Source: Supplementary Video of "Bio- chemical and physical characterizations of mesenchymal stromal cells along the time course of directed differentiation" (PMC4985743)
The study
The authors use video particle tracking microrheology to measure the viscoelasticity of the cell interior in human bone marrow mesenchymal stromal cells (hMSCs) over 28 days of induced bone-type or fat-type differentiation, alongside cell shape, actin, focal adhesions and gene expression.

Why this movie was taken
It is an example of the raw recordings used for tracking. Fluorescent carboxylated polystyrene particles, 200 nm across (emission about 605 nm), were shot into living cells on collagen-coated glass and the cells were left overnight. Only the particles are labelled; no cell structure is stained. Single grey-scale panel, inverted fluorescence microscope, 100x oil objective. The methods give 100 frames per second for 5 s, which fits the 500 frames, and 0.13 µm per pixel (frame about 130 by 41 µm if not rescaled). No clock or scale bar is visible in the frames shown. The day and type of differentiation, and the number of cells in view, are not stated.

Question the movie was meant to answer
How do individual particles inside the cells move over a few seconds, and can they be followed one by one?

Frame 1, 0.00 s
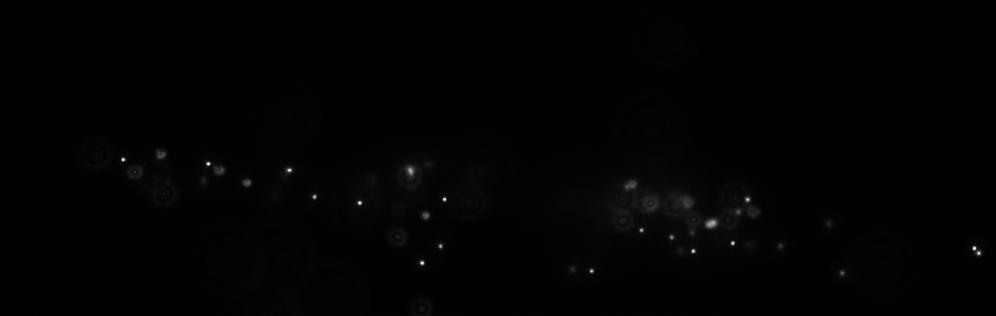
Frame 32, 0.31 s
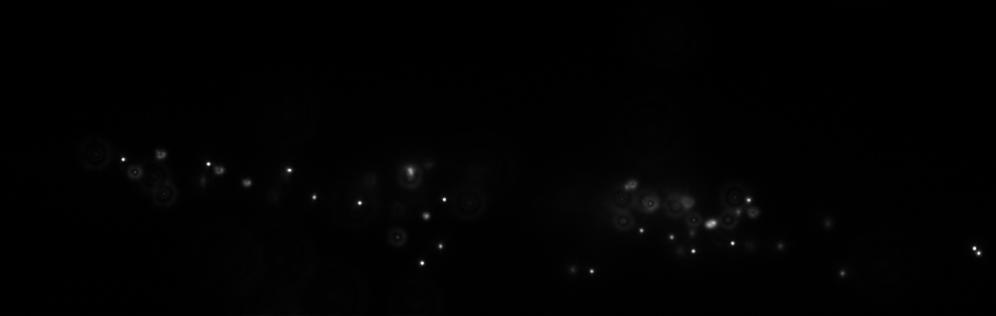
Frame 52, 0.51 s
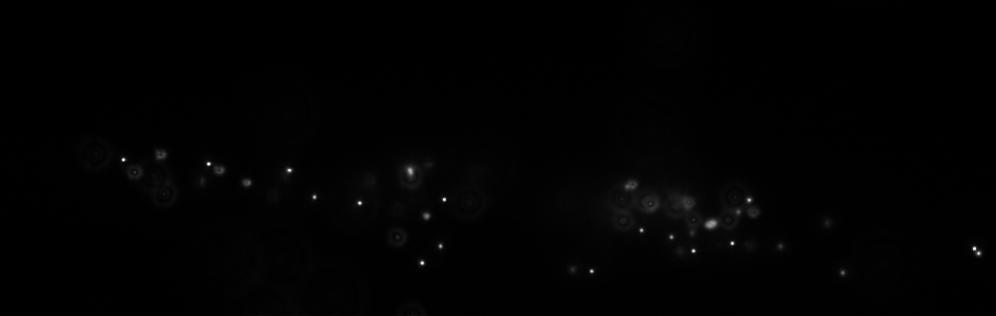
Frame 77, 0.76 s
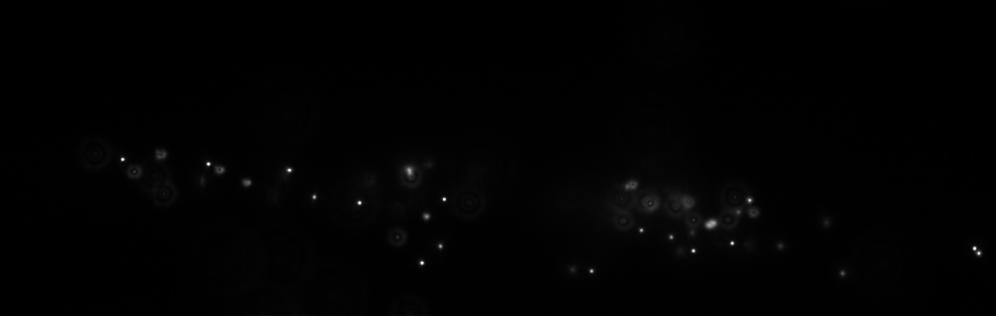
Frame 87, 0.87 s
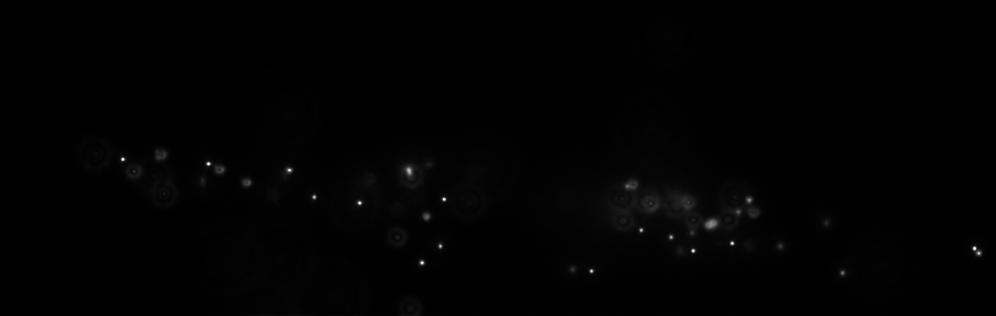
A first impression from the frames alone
One particle makes a long stop-and-go run on a bent path while its neighbours stay caged. In the frames it moves about 1.2 µm in 5 s, mostly toward the denser group: a run of about 0.45 µm, a pause from about 0.9 s, a backward step near 1.7 s, then a resumed run that bends. Typical sharp particles stay within about 0.2 µm. Its spread grows faster than free diffusion. From other work (3T3 fibroblasts), endocytosed beads do this on average and bombarded beads do not. The inference is that one bead in a 'passive cytoplasmic probe' preparation may be cargo in a vesicle or tied to moving mesh. Averaging it with the caged beads would make the cell look softer. Loose attachment outside a cell is not excluded. Its speed is well below typical fast motor transport, so a loaded or tethered carrier, or a network flow, is more likely than a free microtubule run.

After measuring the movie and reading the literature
One tracer bead of 25 is not diffusing
In this single five-second recording, one of 25 tracked fluorescent beads at a stem cell moves 1.1 micrometres in a persistent run with a near-pause and a quick step back, too directed for passive jiggling, but nothing in the movie shows what moves it or whether it is inside the cell.

One bead of the 25 tracked in this movie is clearly not diffusing; why is untested. The file has no endosome, membrane or microtubule label, no drug treatment, no cell outline, and the paper has no second movie.

What is seen: the dim bead between the dense cluster and the far pair moves 1.13 µm in five seconds, while 20 of the 25 move no more than 0.25 µm. A second tracker agrees to 9 nm, drift is under 0.08 µm and the file freezes only at its last frames. Its mean square displacement grows with exponent 1.59, the highest of 25. Tested against its own Brownian simulation and corrected for 25 beads, it alone passes on exponent, heading and net displacement. It runs at about 0.5 µm/s, nearly stops, steps back 0.16 µm in 0.2 s and resumes.

What limits this: over 0.5 s steps the heading is not significant, and a persistent random process reproduces the net displacement in 23-31% of runs and the reversal in 4-7%. Distinct run and pause states are therefore not shown. A second mover (0.53 µm) fails correction. 'Caged' neighbours is too strong, since 11 of 25 have exponents above 1.1.

The likeliest cause, at about even odds, is a bead in a vesicle pulled by motors. Fibroblast vesicles average about 0.55 µm/s, so the speed is ordinary, though their bursts are shorter. Such beads are readily taken up, cells were washed only twice and left overnight, and endocytosed beads are superdiffusive where bombarded ones are not. Network movement or surface movement remain open. The backstep starts within about 20 ms of a 0.11 µm shift of a pair 20 µm away, but 11 of 276 bead pairs coincide as strongly and there is no clear cell-wide burst.

The cost to the measurement, in this movie only: the bead raises the pooled mean square displacement by 6% at 0.1 s, 42% at 1 s and 62% at 2 s; with well-focused beads only, 7%, 49% and 72%. The authors report 10 Hz because low frequencies carry active processes. 'Looks softer' is thus small near their reported value. All six figures show averages or other assays; supplementary tracks were unavailable. The nearest paper already separates endocytosed from bombarded beads; this adds one uncontrolled example.

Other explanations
1. Bead in, or tied to, a moving cytoskeletal network or organelle, 25%. For: backstep onset at frame 165 (5-95%: 164-166), and the pair 19.5 µm away shifts +0.11 µm in x from frame 166 (164-168); circular-shift null 0 of 445; 0.25 s speed correlations with the two pair beads 0.32 and 0.56. Against: chosen after seeing it; 11 of 276 bead pairs show coincidences as strong; x correlation with the pair over the movie is p 0.06, and -0.48 outside the event; no cell-wide burst (maximum p 0.08-0.51; variance p 0.02-0.03); the two nearest beads (6.6-7 µm) do not run.
2. Bead on the outer membrane or a protrusion, 15%. For: it starts out of focus; adsorbed 100 nm beads can travel micrometres along a membrane in seconds; no outline, and the haze around it may be scattered light. Against: a near-stop and reversal within one run are not typical of free surface diffusion (inference). Untested.
3. Persistent random fluctuation of the cell interior, 8%. It gives the net displacement (23-31%) and the reversal (4-7%), but persistence itself implies active driving (established knowledge).
4. Passive Brownian motion, drift, focus or codec artefact, under 2%. Excluded by the corrected null, two trackers, reference beads and frame checks.

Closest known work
Nearest: PMC2737638 (opened): same biolistic method, carboxylated 100 nm beads in 3T3 fibroblasts; endocytosed beads superdiffusive, bombarded subdiffusive; cells washed repeatedly and no probed bead underwent directed motion. Left as new: only that 1 of 25 tracked beads in an hMSC preparation with lighter washing is clearly non-diffusive.
PMC6125338 (opened): fibroblast vesicles switch between directed (about 550 nm/s) and non-directed motion; similar speed, endogenous cargo, shorter bursts.
PMC2850365 (opened): magnetic endosomes, exponent 1.3, microtubule dependent; similar scaling.
PMC9035719 (opened): endocytosed particles with directed lateral and axial motion; same combination, deliberately endocytosed.
PMC10510712 (opened): uptake and surface motion of 40-200 nm carboxylated beads; supports both vesicle and membrane readings.
PMC12937800 (opened): pause-and-run of endosomes and vesicles.
PMC6050483 (opened), same 200 nm biolistic preparation, and PMC7957533 (opened), beads in hMSC: no directed bead in the passages read.

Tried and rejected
Stage drift (at most 0.075 µm). Repeated frames and block freezing (only transitions 492-498). Fit artefact (centroid tracker agrees). Global focus change (sharp beads mostly constant; brightness-change correlations with other beads are mixed, -0.49 to 0.55). Brownian motion and constant drift plus diffusion (simulated). Whole-cell synchronous jump (maximum not above the shift null). Claim of a second carried bead: withdrawn, fails correction for 25 beads. Cell outline from background haze (8-bit, few grey levels; not decisive). Defocused beads 712,223 and 221,169 have unreliable fits (sigma 3.7-4.9 px); dropping beads with sigma above 2.6 leaves 22, of which 18 moved no more than 0.25 µm. Bead 842,272 jitters strongly without travel; not pursued. Beads were not assigned to cells.

